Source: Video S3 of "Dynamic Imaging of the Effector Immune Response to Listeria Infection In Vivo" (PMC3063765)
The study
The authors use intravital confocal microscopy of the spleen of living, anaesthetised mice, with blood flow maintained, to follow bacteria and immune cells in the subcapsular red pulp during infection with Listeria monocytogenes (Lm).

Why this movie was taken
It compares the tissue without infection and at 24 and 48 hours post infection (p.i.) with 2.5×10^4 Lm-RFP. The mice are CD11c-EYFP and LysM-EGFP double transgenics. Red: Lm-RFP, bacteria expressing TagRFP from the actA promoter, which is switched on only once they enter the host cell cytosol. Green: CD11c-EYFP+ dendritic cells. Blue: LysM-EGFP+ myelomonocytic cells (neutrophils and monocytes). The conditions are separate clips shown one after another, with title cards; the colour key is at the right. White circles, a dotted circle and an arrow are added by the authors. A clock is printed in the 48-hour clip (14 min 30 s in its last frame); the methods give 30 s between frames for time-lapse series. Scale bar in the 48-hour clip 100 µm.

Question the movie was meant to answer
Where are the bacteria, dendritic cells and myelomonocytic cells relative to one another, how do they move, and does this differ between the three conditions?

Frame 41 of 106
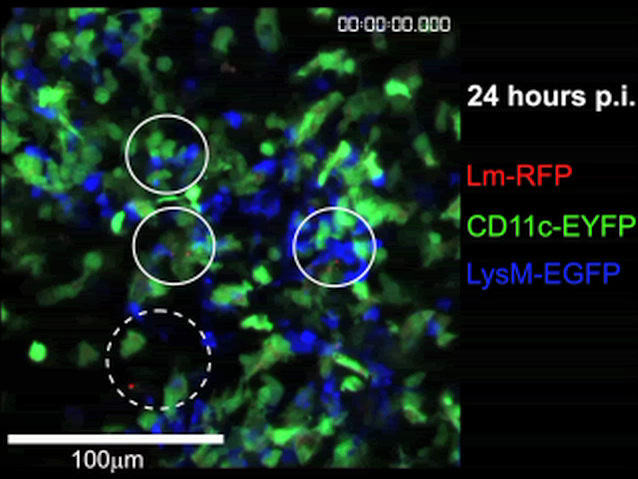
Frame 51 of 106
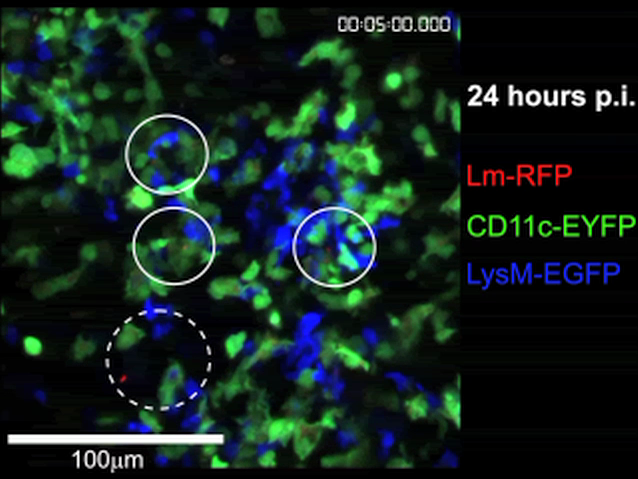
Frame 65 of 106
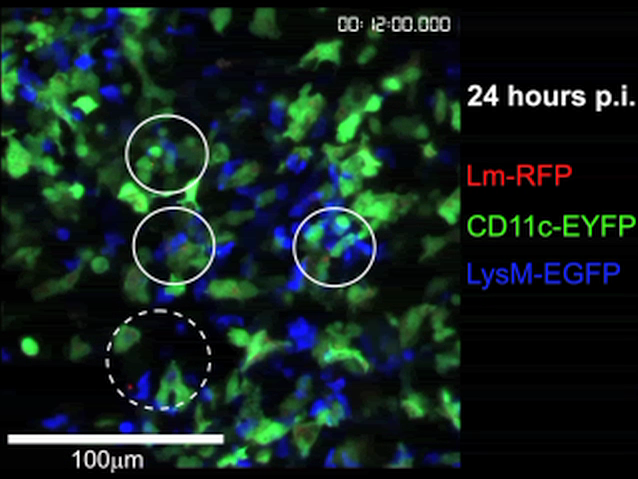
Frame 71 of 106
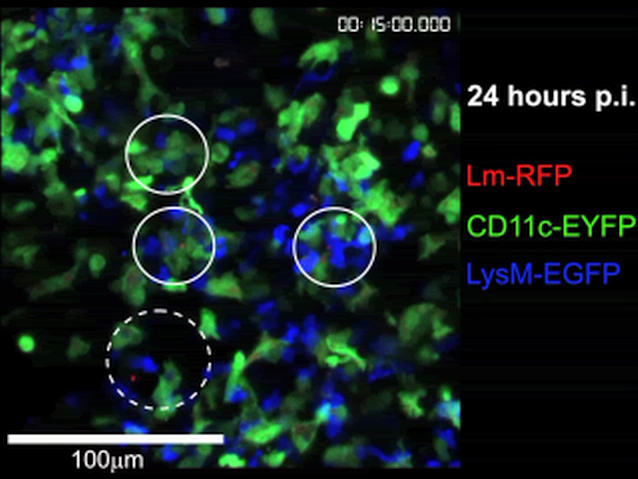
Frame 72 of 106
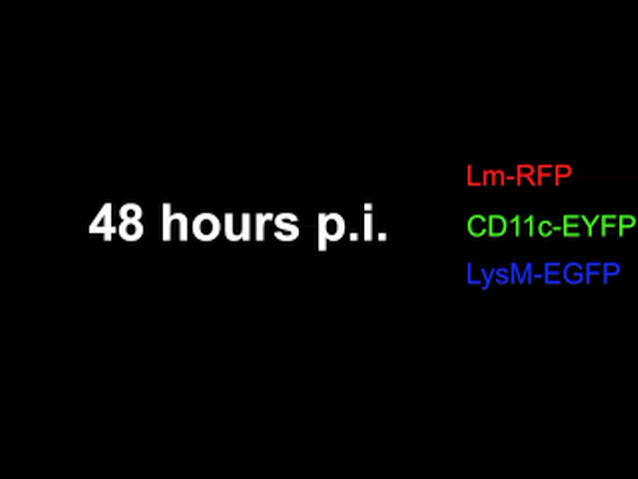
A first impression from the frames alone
Several bright compact CD11c-EYFP+ cells dock on one elongated cell and then leave toward the isolated bacterium's region. Bright compact CD11c-EYFP+ cells sit on or beside the elongated cell around frames 43-46. One then crawls to the dotted area (about frames 49-61). A second group docks by frame 58 and separates. By frames 67-71 one member has moved to the edge of the dotted area and another slides off the elongated cell's end nearest it. The notes treat these as separate searching cells. Taken together, they share a stop and a roughly common heading over 15 min. A resident stromal-like or macrophage-like cell could act as a track or relay, or a weak gradient from the bacterium or its contacted neighbour could bias migration. Three cells in one plane are too few to exclude chance or the shape of the open space. The shared heading is seen; guidance is inference.

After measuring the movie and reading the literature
Bright crawling CD11c cells touch one anchored cell
In one Listeria-infected mouse spleen field, three bright rounded immune cells touched the same long anchored cell and ended closer to a lone bacterium, but one field and three cells cannot show that anything guided them.

What could not be tested comes first. The clip gives no depth and no cell-type marker, there is only one such isolated bacterium, and none of the other clips has enough moving CD11c+ cells to repeat the event. Guidance, relay and gradient are therefore untested.

What is seen: three bright compact CD11c-EYFP+ cells touch, or overlap in the image, one long anchored cell. A leaves and crawls 41 um to another anchored cell. B hovers eight minutes and then slides along the long cell, still attached at the end. C arrives from above and leaves sideways to the upper edge of the dotted circle. They move at about 4-6 um/min, and 3 of 3 end nearer the bacterium. Only 2 of 3 have left, and C is 61 degrees off target at the end. Drift is too small to explain it.

Is it more than chance? The evidence is mixed. Against guidance: mobile tracks elsewhere show no bias to the bacterium (9 of 15, p = 0.30), other anchored cells are touched too, and the left side is the open side. For it: mobile bright signal occupies this cell's rim in 45% of frames against 15% for random placements, of which 13% do as well, and only one other of the outlined anchored segments reaches it. Only 6% of alternative target points fit the three headings as well on average, 1.6% by the worst angle. These went against my first reading. They are still after-the-fact figures, since the cells, the stop and the target were picked because they looked striking. I keep layout plus chance as the best account at about 70%, with contact guidance of B the leading rival.

The firmer, narrower point is that motile CD11c-EYFP+ cells are present in this field. The same tracker finds 16 of 56 tracks moving over 8 um here (tracks, not cells), 0 of 58 uninfected, 0 of 47 at 48 hours and 1 of 49 in the other 24-hour movie; it does find moving blue cells in the uninfected clip. So this is 1 of 2 fields at 24 hours. The paper describes these cells as largely non-motile before infection and tracks only LysM+ cells (Figures 1, 3, 4). Text S1 was not available. Infection-induced movement of YFP+ cells at this site was reported later in malaria (PMC4450059); crawling on stromal cells is known for T cells in the spleen (PMC7237890) and dendritic cells (PMC3556784).

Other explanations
1. Anchored cell as track or preferred stop. FOR: B slides down its axis; high mobile contact. AGAINST: only 1 of 3 clearly moves on its surface, C leaves sideways; one anchored cell. About 15%.
2. Attraction by the bacterium or its neighbour. FOR: 3 of 3 approach; few alternative targets fit as well. AGAINST: C ends 61 and A 44 degrees off; no field-wide bias (9 of 15), though that does not exclude a short-range signal. About 7%.
3. Relay, where contact sets the next destination: only order of events. About 3%.
4. Overlap at different depths. B's outline shrinks at frames 49-53, so some contacts may be projection; cannot be excluded, about 5% as the whole account. Tissue drift is too small.
5. LysM-EGFP+ cells shown as green: green 197-255 against blue 70-124 argues against; raw unmixing unavailable.
Identity: NK or monocyte-derived cells may carry the reporter (established knowledge, not tested). The long cell is redder relative to green (0.40-0.62 against 0.24-0.39), compatible with an autofluorescent macrophage, but saturation and display scaling prevent a firm reading.

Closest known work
Nearest: PMC4450059 (opened by keyword). Same reporter and site (subcapsular red pulp); YFP+ cells non-motile in naive mice, faster and farther-moving 12 h after malaria infection. Left as new: the same kind of movement in one Listeria field at 24 h, in a compact minority, with contacts on anchored cells.
PMC7237890 (opened by keyword): T cells latch onto perivascular stromal cells in spleen red pulp and migrate one way. Same: resident cells as track. Differs: T cells, mechanism tested.
PMC3556784 (opened by keyword): dendritic cells crawl along reticular cells through CLEC-2 and podoplanin; spleen-derived networks also supported it in culture (data not shown there). Differs: lymph node and culture, no infection.
PMC3063765 (source, opened): directed motility only for LysM+ cells.

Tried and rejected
Unmasked phase correlation was misled by the static circles. Automatic tracks broke at circles and merges, so A-C were placed by eye. First bacterium position (y 401) was wrong by 15-25 px; a check replaces it. First docking test counted static bright cells (32%); replaced by the mobile-only test, which went against my first reading. The 16 of 56 tracks include several fragments of A-C and may include segmentation jumps in dense areas, so it is not a count of cells. Tracker positive control: 10 of 18 blue tracks in the uninfected clip move >8 um. Colour samples for two other anchored cells hit dark pixels and the repeat failed with a coding error; not used. Not possible: depth, identity, repeat around other isolated bacteria.

